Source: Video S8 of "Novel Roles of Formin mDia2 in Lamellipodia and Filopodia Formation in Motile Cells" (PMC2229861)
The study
The authors ask what mDia2, a protein that nucleates actin filaments and stays bound to their growing ends, does at the protruding edge of cultured cells. They deplete it with siRNA or express a permanently active form, and use light and electron microscopy.

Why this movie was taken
It is a close-up of a small region at the edge of one living mouse melanoma B16F1 cell expressing GFP-ΔGBD-mDia2, an active mutant lacking the GTPase-binding domain and part of an inhibitory domain. The same cell was afterwards extracted and examined by electron microscopy, so that its recent live history could be compared with its actin filaments. Top panel: GFP fluorescence (white), showing where the active mDia2 is. Bottom panel: phase contrast of the same region with the GFP signal overlaid in red. Actin itself is not labelled. The file has 10 frames; no clock or scale bar is printed in the frames, and the frame interval is not stated for this movie.

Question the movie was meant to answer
How is active mDia2 distributed along the cell edge over time, and does the shape of the edge change along with it?

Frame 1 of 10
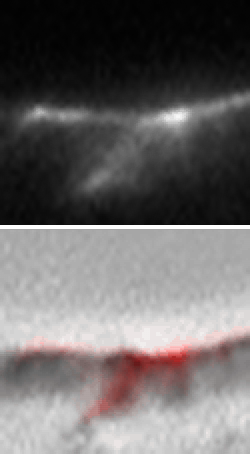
The edge of this melanoma cell protrudes by assembling actin against its membrane. In B16F1 lamellipodia, Arp2/3 complex builds a branched network whose growing barbed ends face forward. The formin mDia2 can nucleate unbranched filaments and stay on their barbed ends, feeding in subunits while shielding them from capping protein. Normally mDia2 folds into an inhibited state until Rho-family GTPases bind its GTPase-binding domain. ΔGBD-mDia2 lacks that control, so its location should report where active formin gathers, probably on growing barbed ends, though actin itself is unseen. The experiment asks whether the formin stays spread along the edge or concentrates, and whether the edge changes shape with it.

At the start, active mDia2 already lines the membrane as a thin but uneven band. One short stretch is strongly enriched, a longer neighbouring stretch is moderately enriched, and a weaker segment separates them. The edge is still smooth and gently concave, with no finger-like protrusion, so local enrichment here exists without an obvious shape change. A fainter oblique streak of mDia2 runs back into the cell from near the weak segment, along a phase-dense structure. This could be a ruffle or fold, or an actin bundle carrying formin; one frame cannot decide.

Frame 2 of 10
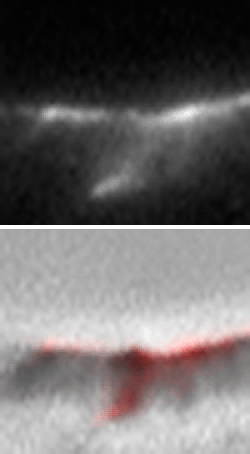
Active mDia2 is redistributing within the edge while staying bound to it. The strongest patch has stretched into a longer, more even band along the membrane. This would fit formins riding filament ends that spread sideways as they grow, or exchange of mDia2 with a cytoplasmic pool; the frames cannot separate these. Both enriched stretches and the inner streak shift the same way along the edge by a similar amount. In the whole-cell movie of this cell, where these frames are 10 s apart, the cell body shifts only about a fifth as far, so drift does not explain it: formin is travelling along the margin. In models of the lamellipodium, filaments inclined to the edge carry their ends sideways as they polymerise (PMC5206285), a plausible cause here, although a travelling fold of the margin would also carry its signal along.

In the weak segment, a small spot of mDia2 now sits where the phase-dense structure meets the edge, and the outline there looks slightly peaked. This is a possible first shape change, but too small to call a protrusion.

The inner streak has sharpened into a short rod at its rear end, its link to the edge remaining diffuse. A ruffle carrying formin on its folded margin seems plausible, but a bundle remains possible.

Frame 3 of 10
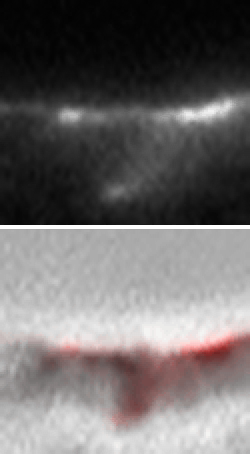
Active mDia2 is concentrating into separate clusters along the edge. The moderately enriched stretch has drawn into one compact spot with a dim tail, while on the other side of the weak segment the strong patch has spread farther along the edge at about the same peak level. Formins could be gathering as filament barbed ends converge, or binding in some places and leaving others; total signal at two time points cannot tell these apart.

Both clusters moved along the edge in the same direction again, the compact one farther than the inner rod. The cell body moved only about a tenth to a sixth as far as the clusters, so lateral travel of the formin-rich sites, not drift, accounts for most of this.

The small spot in the weak segment has faded and no protrusion grew there, so the slight peak in frame 2 was probably not the start of one. The inner rod has shortened and dimmed although its phase-dense structure persists. A ruffle whose margin is losing formin, or leaving focus, would fit, but a bundle is not excluded.

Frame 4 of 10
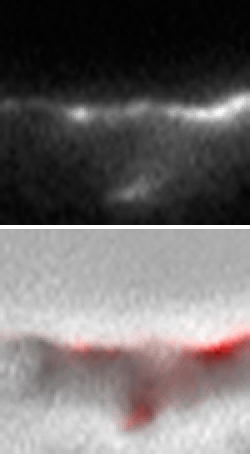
Active mDia2 keeps its clustered arrangement at the edge. The compact cluster and the long enriched stretch move along the edge by about the same distance as the inner rod, while the cell body behind them hardly shifts. Formin-rich sites and the inner structure are therefore travelling sideways together relative to the cell, as a laterally moving fold of the margin would, or as filaments growing at a slant to the edge would carry their ends.

Between them, the weak segment again carries a short mDia2 streak, and the membrane bows slightly forward there. The bow is shallow, and the similar signal in frame 2 faded, so this may be transient formin binding or a small rocking of the edge. The brightest clusters sit no farther forward than their neighbours, so more formin has not yet meant more protrusion locally.

The inner rod looks a little longer at the rear of its phase-dense structure but keeps the lower level it fell to in frame 3. A ruffle margin changing shape after losing some formin seems plausible; a bundle still cannot be excluded.

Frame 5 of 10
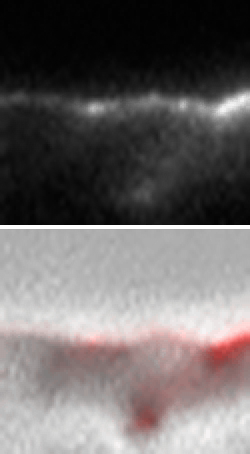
Active mDia2 is breaking into smaller clusters as the edge becomes gently scalloped. The near end of the long enriched stretch now stands apart as a small spot, separated by a dimmer gap from the bright remainder. Since this spot was already a faint shoulder, the formin between it and the main cluster probably thinned, through detachment or through filament ends gathering to either side. The compact cluster has dimmed somewhat, and it and the bright stretch have again travelled along the edge many times farther than the cell body moved.

The shallow bow between the clusters has persisted and become clearer, so this stretch of membrane probably did advance relative to its flanks, unlike the peak in frame 2. Yet mDia2 there is weak, while brighter clusters sit in the shallow recesses beside it. Other barbed ends, perhaps made by Arp2/3, could push the bow.

The inner rod has faded to a diffuse patch while its phase-dense structure remains, again favouring a changing ruffle without excluding a bundle. The margin just behind the edge is also becoming less phase-dense, as if a thick, ruffled rim were starting to flatten.

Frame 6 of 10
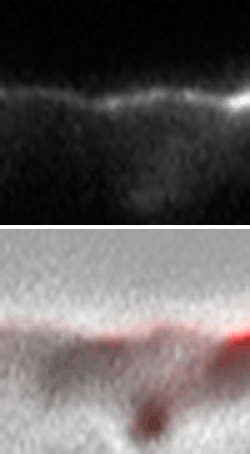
Active mDia2 is evening out into a more continuous band as the edge becomes more clearly scalloped. The compact cluster has dimmed to a level near that of its neighbours as it travelled on, and the small isolated spot now blends into a thin line across the bow. Formin has probably left the cluster and bound elsewhere, or its filament ends have spread; focus could contribute to the dimming. The signal along this stretch of edge has fallen by about 30% since frame 1 while the cytoplasm stayed level, so bleaching is not the obvious cause; part of the strong patch has also left the view.

The bow has broadened and its crest lies slightly farther forward. The flank beyond the fading cluster also bulges, leaving a shallow recess between two convex stretches. Both bulges carry a thin mDia2 line, so formin may contribute to their advance, but the brightest patch still sits beside the bow. The strong patch keeps travelling along the edge and is now partly out of view.

The inner mDia2 patch is fainter, while its phase-dense structure has become compact and rounded. This better fits a ruffle folding back than a straight bundle.

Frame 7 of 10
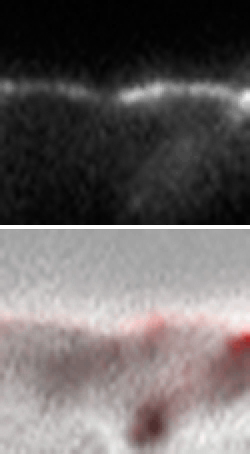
Active mDia2 is accumulating on one flank of the bow and thinning in the recess beside it. The flank now carries two moderate patches. The one nearer the recess lies where the compact cluster should be if it kept travelling, and the dim gap opening behind it is where that cluster was in frame 6. The one nearer the crest has scarcely moved since the bow formed. The enrichment is therefore probably a travelling cluster arriving at the bow, although fresh binding to newly exposed barbed ends could look the same. It is modest, about a quarter above frame 6, and the far side of the bow has not changed. The bow advanced before this enrichment, so mDia2 may be joining or sustaining the protrusion rather than starting it.

Both convex stretches lie farther forward, while neither the cell body nor the rounded phase-dense structure moved forward, so this is real protrusion. The margin just behind the edge has lost about half of its phase density since frame 6, so a thick or ruffled rim is probably flattening into a thin lamellipodium. The inner structure's own mDia2 signal remains faint and diffuse.

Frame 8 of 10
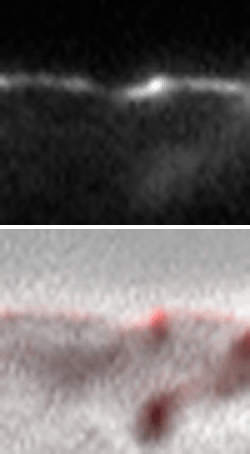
Active mDia2 is gathering into one focus where the recess meets the bow. In frame 7 this flank carried two moderate patches. Now the end nearer the recess has dimmed to a tail while the patch nearer the crest is compact and nearly half again as bright, and the flank's total signal has risen only slightly. That is expected if the travelling cluster's formin-bound barbed ends are sliding into the slower patch, although unbinding at one site and binding at the other would look similar.

A short phase-dense streak, barely hinted at before, now runs back into the cell from the focus. This is probably filaments bundling behind clustered formin, an early stage of a microspike or filopodium. The membrane at the focus reaches no farther than the crest beside it, so no projection has formed. The earlier compact cluster dimmed as it travelled, so this focus may not last either.

The two convex stretches lie farther forward again. The cell body did not move forward with them, so the advance is protrusion; the inner structure's similar forward shift is probably its own reshaping. The recess remains poor in mDia2.

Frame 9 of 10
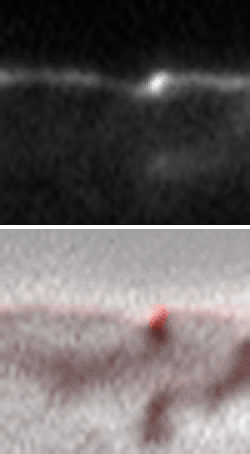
Active mDia2 is condensing further into the single focus, and the bundle-like structure behind it is maturing. The patch on the recess side has dwindled to a short tail while the focus stays bright and has lengthened from front to rear; the band across the bow is nearly unchanged. This fits formin-bound barbed ends converging into one bundle, their tips staggered along its axis, though unbinding along the tail and binding at the focus would look alike. The formin has also stopped travelling: after moving steadily along the edge it now shifts no farther than the cell body. The phase-dense streak behind the focus is darker and longer, so a microspike or early filopodium is now more likely, and gathering filaments into a bundle may be what arrests the sideways movement.

The tip still barely projects. The neighbouring edge advanced at least as much, most of all in the recess, suggesting general protrusion. Formin is therefore concentrated over an apparent bundle before any finger outgrows the lamellipodium.

The inner structure stayed put but has lengthened again, weakening frame 6's case for a folding ruffle.

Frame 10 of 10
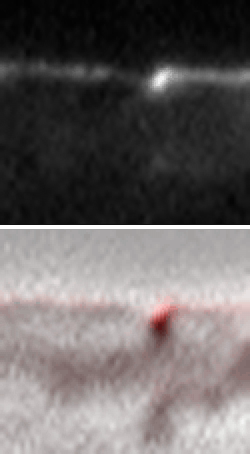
Active mDia2 stays locked in the single focus while the lamellipodium advances around it. The membrane on both sides has moved forward, most on the recess side, and the rear of the focus trails obliquely into the front of the phase-dense streak, which has darkened further. This fits formins on barbed ends staggered along a young bundle, with some probably lagging behind the membrane. The tail toward the recess is gone, absorbed into the focus or lost by unbinding, while a thin mDia2 band persists along the bow. The focus again hardly moves along the edge.

The cell body did not follow the edge, so the advance is real protrusion. The recess has not disappeared: it has narrowed against the focus, which sits at its wall. The inner structure's mDia2 has almost vanished and its identity stays unresolved.

No finger projects at the focus. By the end, lasting clustering coincides with an apparent bundle embedded in the lamellipodium, suggesting that formin gathers filaments before a filopodium projects. Only the electron microscopy can show whether the streak is bundled actin.

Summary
The melanoma cell advances its edge by adding actin at membrane-facing barbed ends. mDia2 can hold such ends and keep them growing, and this mutant is probably permanently active, so its signal likely marks them, although actin is unlabelled. The frames match the clocked whole-cell movie (Video S7) one for one, so they are 10 s apart and span 90 s.

In frames 1–3, mDia2 lined a nearly smooth edge unevenly and its enriched stretches became clusters. Through frames 1–8 the clusters travelled along the edge in one direction, the compact one about three times as far as the edge advanced. The cell body moved less than a tenth as far, so this was not drift. In frames 4–6 the edge became scalloped and, through frame 7, the phase-dense margin thinned, probably a ruffled rim flattening into a thin lamellipodium. In frame 7 the compact cluster apparently reached a slower patch on one bow of membrane. In frame 8 they condensed into a focus with a short phase-dense streak behind it. The focus then stopped travelling and persisted through frame 10 while the streak darkened. The streak looks like a young filament bundle, but no finger had projected.

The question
The movie answers partly. The distribution is clear: active mDia2 stays at the edge as an uneven band whose clusters travel sideways, dim or spread, then gather into one lasting focus (frames 8–10). The strong patch that left the view around frame 6 was not lost: in Video S7 it also ends as a compact focus.

The link to shape is looser. Bright clusters sat level with their neighbours or in recesses, and the bow advanced while mDia2 there was weak (frames 4–6). The focus formed at the wall of a recess and never reached ahead of the adjacent crest. Clustering therefore matches apparent bundle formation better than local protrusion. One small region cannot show cause, and bundling needs the electron microscopy.

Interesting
1. The formin-rich sites travelled along the edge and halted as the streak appeared (frames 1–8, then 9–10). In models, filaments slanted to the edge carry their ends sideways as they grow (PMC5206285), so bundling may stop this by aligning them; a moving ruffle could also carry the signal. The travel and halt are secure, the explanation tentative. Actin speckles imaged with mDia2 would test it.

2. The focus grew as the neighbouring tail shrank (frames 7–10), with their combined signal staying within about 20%. This suits a travelling cluster sliding into a slower one, as in the convergent elongation model, where bundles move sideways, collide and fuse (PMC7296148). I am moderately confident, but unbinding and rebinding could look the same. Photoactivation or single-molecule tracking of mDia2 would separate them.

3. The recess stayed poor in mDia2 and moved along the edge behind the cluster, keeping most of its depth (frames 6–10), while the membrane where it had been filled in. Arp2/3-generated ends might push there without much formin. The movement is fairly secure, the explanation a guess. Imaging Arp2/3 and mDia2 together, with acute Arp2/3 inhibition, would test it.

4. The inner structure lost most of its mDia2 while remaining phase-dense (frames 1–10). In Video S7, similar streaks and a hooked fold lie along the same margin and fade together, which favours ruffles. Loss of focus or an older bundle remains possible, so confidence is low.

